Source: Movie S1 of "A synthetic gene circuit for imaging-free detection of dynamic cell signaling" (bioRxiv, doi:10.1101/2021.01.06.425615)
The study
The authors build a synthetic gene circuit, READer, in NIH3T3 mouse fibroblasts. The Erk-responsive FOS promoter drives an engineered transcription factor (an Erk kinase translocation reporter fused to Gal4-VP64), which can switch on a destabilised GFP from a UAS promoter. They test how GFP output depends on the timing of Erk pathway stimulation.

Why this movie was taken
To watch the circuit's output in living cells under different stimuli, after overnight culture without growth factors. White is TagRFP, expressed uniformly to identify cells; green is GFP, reporting READer activation. Three panels: left, constant growth-factor-free medium; middle, constant 10% serum; right, 10% serum for 1 h, then growth-factor-free medium. Confocal imaging, 60X oil objective, one frame every 6 min. The legend says 5 h, but the printed clock (apparently h:min) runs from 00:00 to 08:00, which fits 81 frames. The exact moment of serum addition relative to 00:00 is not stated. No scale bar is visible in the frames supplied.

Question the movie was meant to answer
Does GFP change over time in each of the three conditions, in which cells, and when?

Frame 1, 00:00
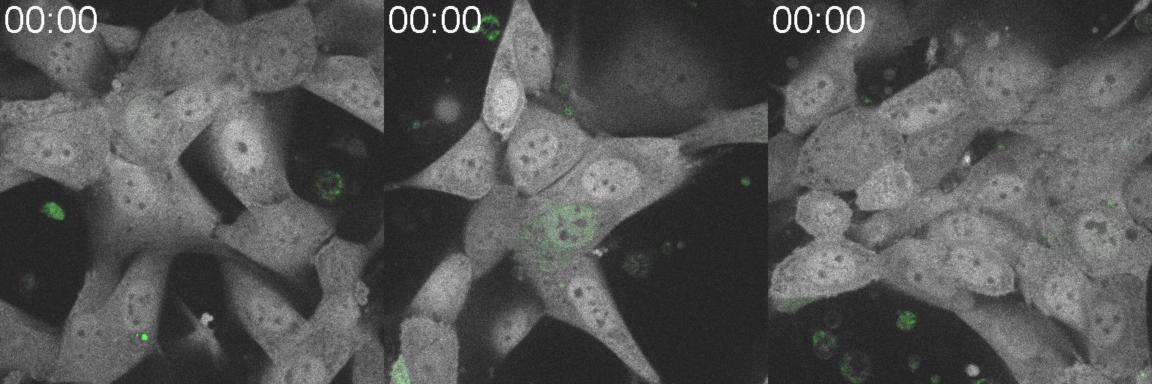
These NIH3T3 fibroblasts carry a circuit that should read out when Erk signaling ends. Serum growth factors activate Ras and Erk, and Erk induces the FOS promoter, which here makes the KTR-Gal4-VP64 transcription factor. Active Erk also phosphorylates the KTR, which is known to drive its export from the nucleus. The same signal that produces the factor should therefore keep it from UAS-GFP. After a pulse, Erk falls, the accumulated factor can enter the nucleus, and GFP should follow after a delay for transcription, translation and chromophore maturation. Under constant serum, output depends on how completely Erk stays active, and adaptation could let some factor through. Because the GFP is destabilised, its level should track recent synthesis.

Most cells are now in the off state expected after overnight starvation: TagRFP fills cytoplasm and nucleus, sparing the nucleoli, with little GFP. The exceptions are a cell at the centre of the constant-serum group, with clear GFP around and in its nucleus, another at that group's edge, and fainter cells in the other two groups. These probably reflect leaky expression or earlier Erk activity, since such early GFP is unlikely to be a response to fresh serum. The bright specks between cells are probably autofluorescent debris, not circuit output.

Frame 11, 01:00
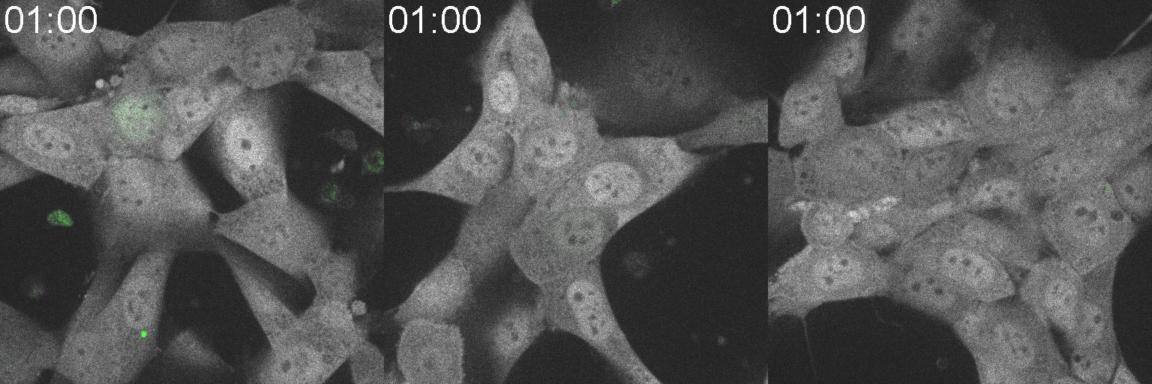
The circuit has not switched on in response to serum: neither serum-treated group shows new GFP, as expected while active Erk holds newly made factor out of the nucleus. In the constant-serum group, the central GFP-positive cell instead fades steadily to a faint trace while its TagRFP stays visible. Its destabilised GFP is probably being degraded faster than it is replaced, perhaps because Erk is exporting pre-existing KTR-Gal4-VP64, though a burst ending by itself would look similar. Meanwhile, one faint cell in the starved group brightens, mostly after 00:30. Without added growth factor, this is probably a sporadic Erk pulse or promoter leak.

Cells in the pulse group close small gaps between them, but the group as a whole covers no more area than before. The constant-serum group widens only slightly, from about 50% to 53% of its field, while the starved group does not. Growth factors are known to drive Rac-dependent lamellipodia, so this weakly suggests serum is already present. In the pulse group, a small, TagRFP-bright cell collapses between 00:12 and 00:18, leaving bright clumps between its neighbours, probably by dying.

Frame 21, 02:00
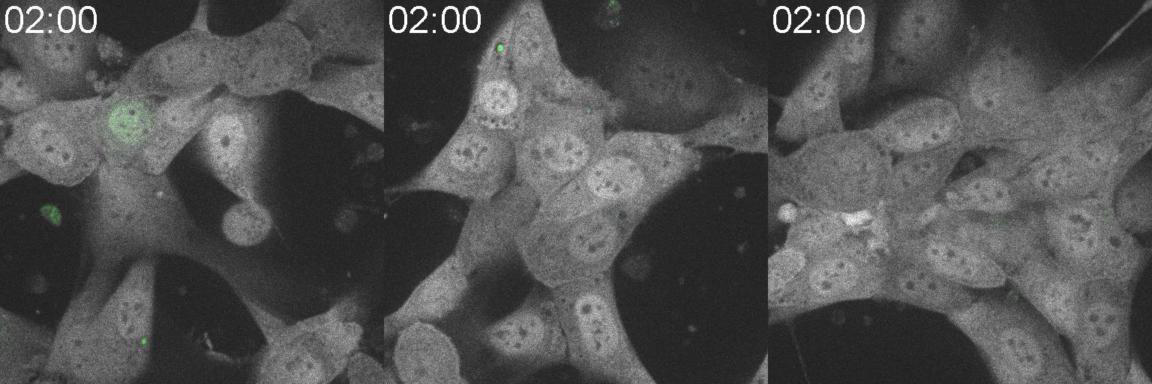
The circuit is still silent in both serum-treated groups, now for what are probably different reasons. Under constant serum, the central cell's remaining GFP fades almost to background by 02:00 while its TagRFP persists. Continued degradation of the destabilised GFP with little resynthesis would explain this, as expected if Erk keeps the factor out of the nucleus. In the pulse group, serum may already be gone if it was added near 00:00, yet no cell clearly gains GFP. The factor could be entering nuclei unseen, since transcription, translation and chromophore maturation still have to follow.

The GFP-positive starved cell stays on, most clearly over its nucleus, so its leak or Erk activity is more than a very brief flicker. A nearby GFP-negative starved cell pulls away from its neighbours after 01:18 and rounds up by about 01:48, still tethered by a thin strand. It keeps its TagRFP and does not bleb, so its membrane is probably intact; mitotic entry or loss of adhesion before death both remain possible.

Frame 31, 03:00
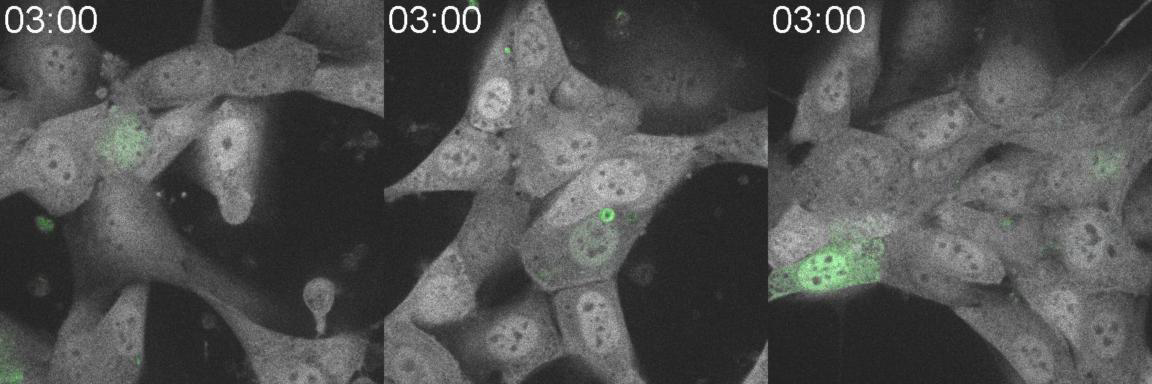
The pulse group begins to deliver the circuit's delayed output. One GFP-negative cell at the group's lower edge turns on faintly at 02:18, brightens fast through 02:42 and by 03:00 has GFP throughout nucleus and cytoplasm; two others, one beside it and one across the group, are only just detectable. If serum came near 00:00 and left at 01:00, the lag of over an hour fits Erk falling, accumulated KTR-Gal4-VP64 entering the nucleus, then GFP synthesis and maturation. Most neighbours stay dark, perhaps because they made less factor or respond more slowly.

Under constant serum, the central cell that had lost its GFP switches on again, weakly and mainly over its nucleus, from about 02:42. Its earlier loss was therefore a pause in reporter synthesis, not a permanent shutdown. An Erk dip could be admitting factor, or the promoter could be bursting. In other NIH3T3 cells, serum-driven FOS transcription peaks near 30 min and returns to baseline within 90 min (PMC7426417), so factor made in such a burst may now be available. The sharp ring beside the nucleus is probably a vesicle or debris.

The rounded starved cell was in mitosis: it pinches into two TagRFP-filled daughters by 02:30, which then move apart. It had probably escaped full cell-cycle arrest despite overnight starvation. GFP persists in the positive starved cell, and another brightens at the edge, so background activation continues.

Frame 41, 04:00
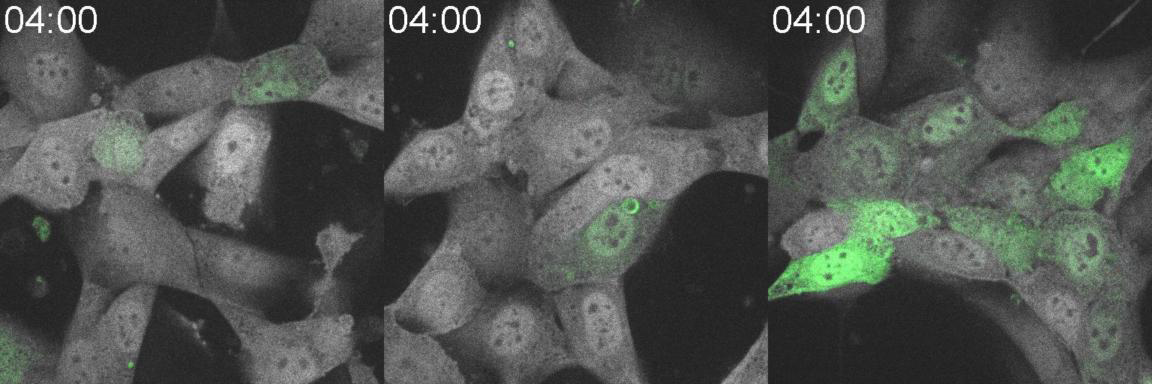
The pulse group now switches on broadly, turning the lone early response into a population output covering roughly a quarter of its cell area. The second cell, beside the first responder, brightens from about 03:12, as does one at the far side; others follow by 03:30-03:48, and a large, spread cell is only weakly positive by 04:00. Slower response therefore explains many of the cells that were dark at 03:00, though a few still lack GFP. The staggering probably reflects differences in Erk shutoff, factor stored during the pulse, or transcriptional bursting. The first responder keeps brightening, so synthesis still outpaces decay of the destabilised GFP.

Under constant serum, the central cell keeps regaining GFP and is now about twice as bright over its nucleus as at 00:00, while a cell at the group's upper edge is barely detectable over its nucleus. The other neighbours stay dark. This fits sustained Erk activity restraining most of the group, with intermittent escape in individual cells.

Among starved cells, a second clear positive appears from about 03:42, so background activation is real but sparse. The two daughters are respreading, as expected after mitosis: the rounded, tethered one flattens after 03:30.

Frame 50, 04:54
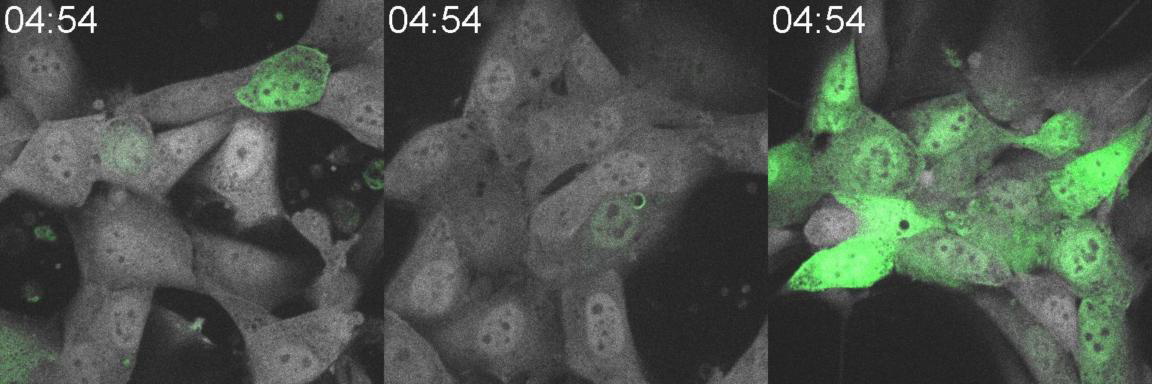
The pulse group is still building its output, nearly four hours after serum removal if the pulse began near 00:00; about 60% of its cell area is now GFP-positive. Most positive cells brighten, including the large, slow cell, while the neighbour beside the first responder catches up with it. A pale cell next to that pair gains weak GFP, and another positive cell emerges at the group's edge. Because destabilised GFP needs continual resynthesis, enough nuclear KTR-Gal4-VP64 probably persists to drive UAS. One compact TagRFP-positive cell stays dark, perhaps having stored too little factor. The brightest cells look close to display saturation, so a plateau there could be hidden. The catching-up cell also forms a round, GFP-excluding vacuole from about 04:12, of unclear cause.

Under constant serum, the central cell holds steady until 04:48; its dimming at 04:54 is shared by TagRFP across the group, suggesting a focus shift. The cell at the group's upper edge becomes faintly but clearly positive by 04:18, so escape is slightly broader.

Among starved cells, the newer positive strengthens while the original fades after about 04:24, consistent with asynchronous background bursts.

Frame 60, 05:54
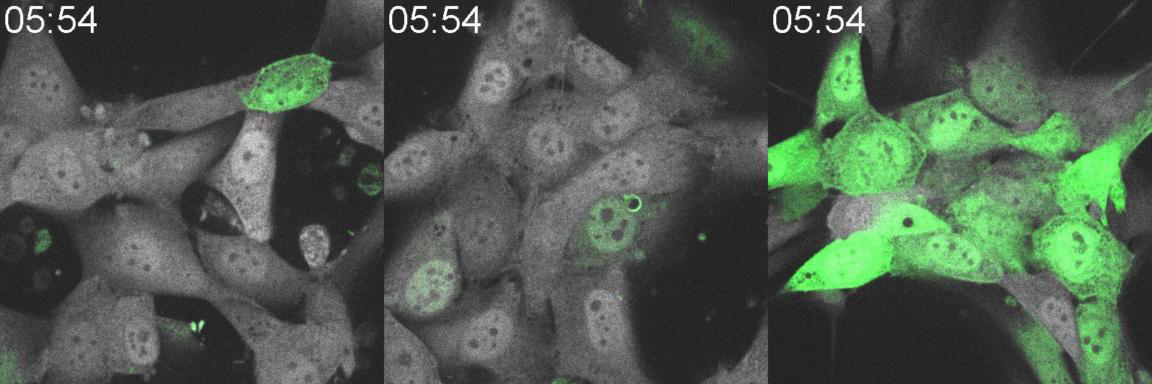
The pulse group continues to accumulate GFP almost five hours after the presumed serum removal, now mainly because slower cells are catching up. The large, spread cell brightens throughout nucleus and cytoplasm, especially after 05:24, and several moderate neighbours also rise, while a pale cell at the upper edge becomes weakly positive. UAS-GFP synthesis therefore still outpaces decay in these cells, probably driven by persisting nuclear KTR-Gal4-VP64. The compact cell remains dark despite its TagRFP.

Under constant serum, escape broadens modestly. The central cell returns to its earlier level once TagRFP recovers by 05:06 and then holds, while a previously dark cell gains GFP from about 05:12, most clearly over its nucleus, and the edge of another positive cell enters at the lower border from 05:48. Partial Erk adaptation or asynchronous Erk dips could admit some factor, but most neighbours stay dark.

The starved group is losing cells. From about 05:00 one mitotic daughter fragments, condensing into a compact granular body by 05:36, and its sister, flattened against a TagRFP-bright neighbour, appears to disperse into round bodies. The original GFP-positive cell keeps fading, then blebs at 05:48 and shrinks by 05:54, so its GFP loss may reflect failing synthesis before death as well as the end of a leak. These deaths look apoptotic, perhaps from lack of survival factors. The newer positive keeps brightening.

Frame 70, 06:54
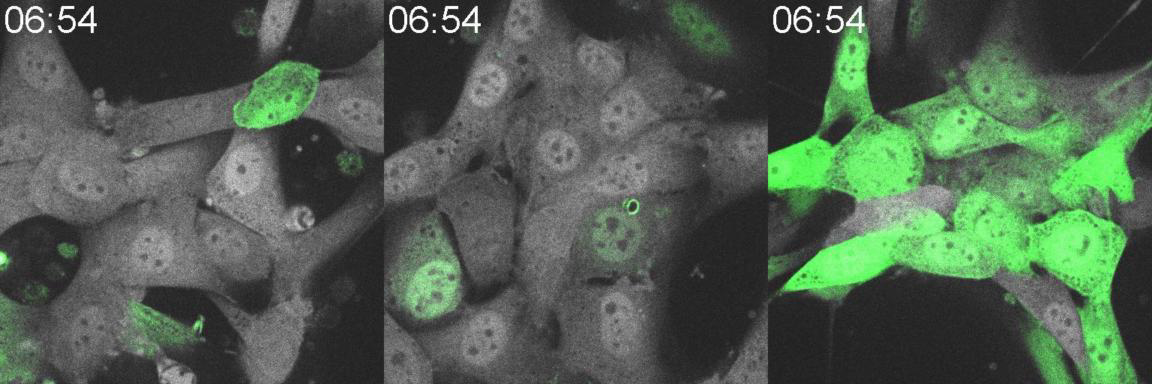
The pulse group stays strongly on nearly six hours after presumed serum removal, but its gains are now uneven. The large cell, now polygonal, brightens throughout, so reporter synthesis probably still exceeds decay there. Many neighbours look steady, although near-saturated display could hide further gain or a plateau. The pale, spread cell beside the vacuolated one draws in abruptly between 06:18 and 06:24 and looks brighter; thickening probably concentrates its GFP, so this need not mean faster transcription. Its neighbour's vacuole shrinks out of view by about 06:36, perhaps by emptying or by leaving the focal plane. The compact cell elongates but remains largely GFP-negative.

Under constant serum, the newer positive cell roughly doubles its GFP, especially after 06:24, as a gap opens between it and a GFP-negative neighbour. The central cell holds until about 06:18, then dims. Escape is therefore getting stronger in one cell without spreading through the group, consistent with cell-specific Erk dips or incomplete nuclear exclusion of the factor.

Among starved cells, the newer positive levels off after about 06:24, and a spreading cell at the lower edge becomes clearly positive from about 06:06, extending the sparse background activation. Next to it a GFP-negative cell rounds up and fills with vacuoles, probably dying, while the dead GFP-positive cell shrinks to a bright remnant.

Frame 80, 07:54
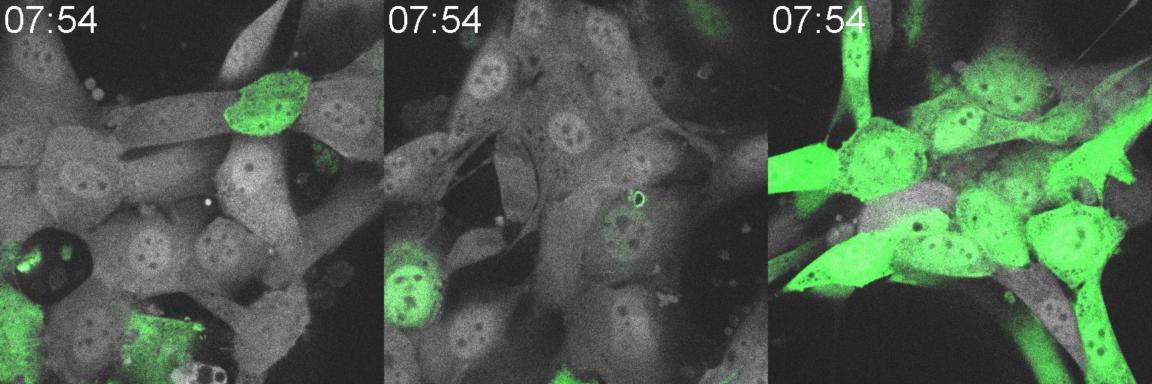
The pulse group holds its output almost seven hours after presumed serum removal, with its overall GFP levelling off after about 07:12. One of the last recruits, the pale cell at its upper edge, still climbs steadily. Two TagRFP-positive cells stay dark, while near-saturated display hides whether the brightest have plateaued. From about 07:18 a granular cluster breaks away beside the elongated dark cell, so that cell may be shedding fragments or lying next to a dying one. The vacuole in its bright neighbour reappears from 07:24, so it had probably only left the focal plane, or has refilled.

Under constant serum, a GFP-negative cell divides. It retracts from its neighbours by 07:06, rounds by 07:24 leaving thin retraction fibres, elongates by 07:36 and is two daughters by 07:42, which are already respreading. NIH3T3 cells released from arrest reached mitosis only after about 22 h in one study (PMC4625951), so this cell had probably not fully arrested. The newer positive cell more than doubles its GFP, strongest over its nucleus, while the central one dims towards background and the one at the lower border extends into the field. Escape remains sparse, and transient in the central cell.

Among starved cells, both positives at the lower edge spread and brighten strongly, so background activation grows late in starvation.

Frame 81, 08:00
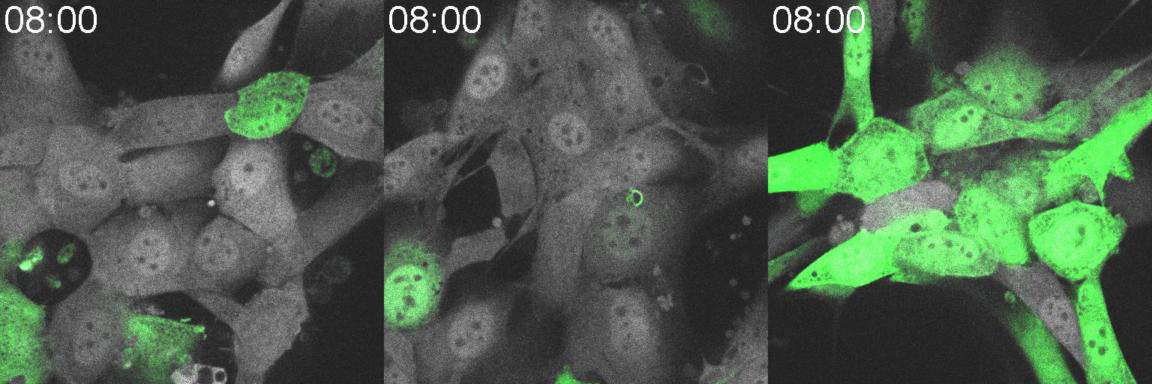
The circuit's state does not visibly change over these last six minutes. In the pulse group, GFP still fills the nucleus and cytoplasm of most cells, while two cells keep TagRFP without GFP. The one at the lower edge has an intact nucleus, so it is probably alive but unresponsive, perhaps having stored too little KTR-Gal4-VP64. The elongated one lies beside granular fragments and shows no clear nucleus here, so poor health could also explain its silence. Under constant serum, the bright positive cell and the faint central one hold, and the new daughters remain GFP-negative. Starved positives also persist.

Across the movie, GFP rises broadly only after the pulse, from about 02:18, cell by cell over several hours, until about 80% of that group's cell area is positive. It reaches roughly 15% in the starved group and 6% under constant serum. This fits a circuit that stores factor while Erk is active and releases it when Erk falls, with some leak when Erk is low, although Erk itself was not imaged and each condition is one small field. Near-saturated display leaves open whether the brightest cells have plateaued, and no general decline is seen by 08:00.

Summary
READer converts the end of Erk signaling into GFP. Erk activates the FOS promoter, which makes KTR-Gal4-VP64, but active Erk should also keep that factor out of the nucleus. When Erk falls, stored factor can enter and drive UAS-GFP.

At 00:00 most cells were off. No serum-treated cell clearly gained GFP before 02:18, when the first pulse-group cell switched on. Others followed from about 03:00-03:12, most were positive by 04:54, and group output levelled off after about 07:12 while slower cells still rose. This fits release of stored factor followed by GFP synthesis and maturation, if serum came near 00:00 and left near 01:00.

Under constant serum, one central cell lost its GFP by 02:00, regained it from about 02:42, held it until about 06:18 and dimmed again. A few others became positive, one strongly after 06:24, while most stayed dark. Among starved cells, scattered positives appeared, suggesting leak or spontaneous Erk pulses, and those at the lower edge brightened strongly after 07:00. The original starved positive faded and then died by 05:54. Erk and the factor itself were not imaged.

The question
GFP changes in all three conditions, but only the pulse produces a broad rise. Pulse-group cells are dark or faint at 00:00 and 02:00, positive over about 60% of their area at 04:54, and over about 80% at 06:54 and 08:00, with two TagRFP-positive cells remaining dark. Under constant serum, early GFP is lost by 02:00; sparse positives then appear from about 02:42, starting with the same central cell, and cover about 6% at 08:00. Starved cells show sparse, asynchronous GFP throughout, reaching about 15%.

The movie clearly answers which cells change and roughly when. It only partly answers the timing relative to stimulation, because serum addition is undated, each condition is one field, and near-saturated display hides peak levels.

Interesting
1. Pulse-group GFP shows no general decline by 08:00, whereas destabilised GFP in the central constant-serum cell faded within two hours. Synthesis probably continues for hours because the nuclear factor is long-lived. I am moderately confident; saturation limits this. Cycloheximide chases of both proteins, with unsaturated imaging, would test it.

2. The central constant-serum cell goes off, on and dim again within eight hours. In the companion Movie S3, one cell under constant serum kept most of its Erk reporter out of the nucleus for about 10 h, and its GFP rose only after about 20 h, once nuclear reporter had risen and begun to fluctuate. Earlier Erk dips in some cells, or promoter bursting, could explain the difference; the cycle is clear, its cause unknown. An Erk sensor in the same cells would separate these, and would also show whether Erk shutoff sets the staggered pulse-group onset.

3. One starved cell divided by 02:30, but its daughters broke up from about 05:00; a constant-serum cell divided by 07:42. Overnight starvation probably left some cells cycling and others close to death, so starting Erk and FOS states may vary. The divisions are certain and the deaths likely; their relevance to GFP is a guess. A CDK2 or FUCCI reporter with a caspase sensor, and READER output sorted by state, would test it.

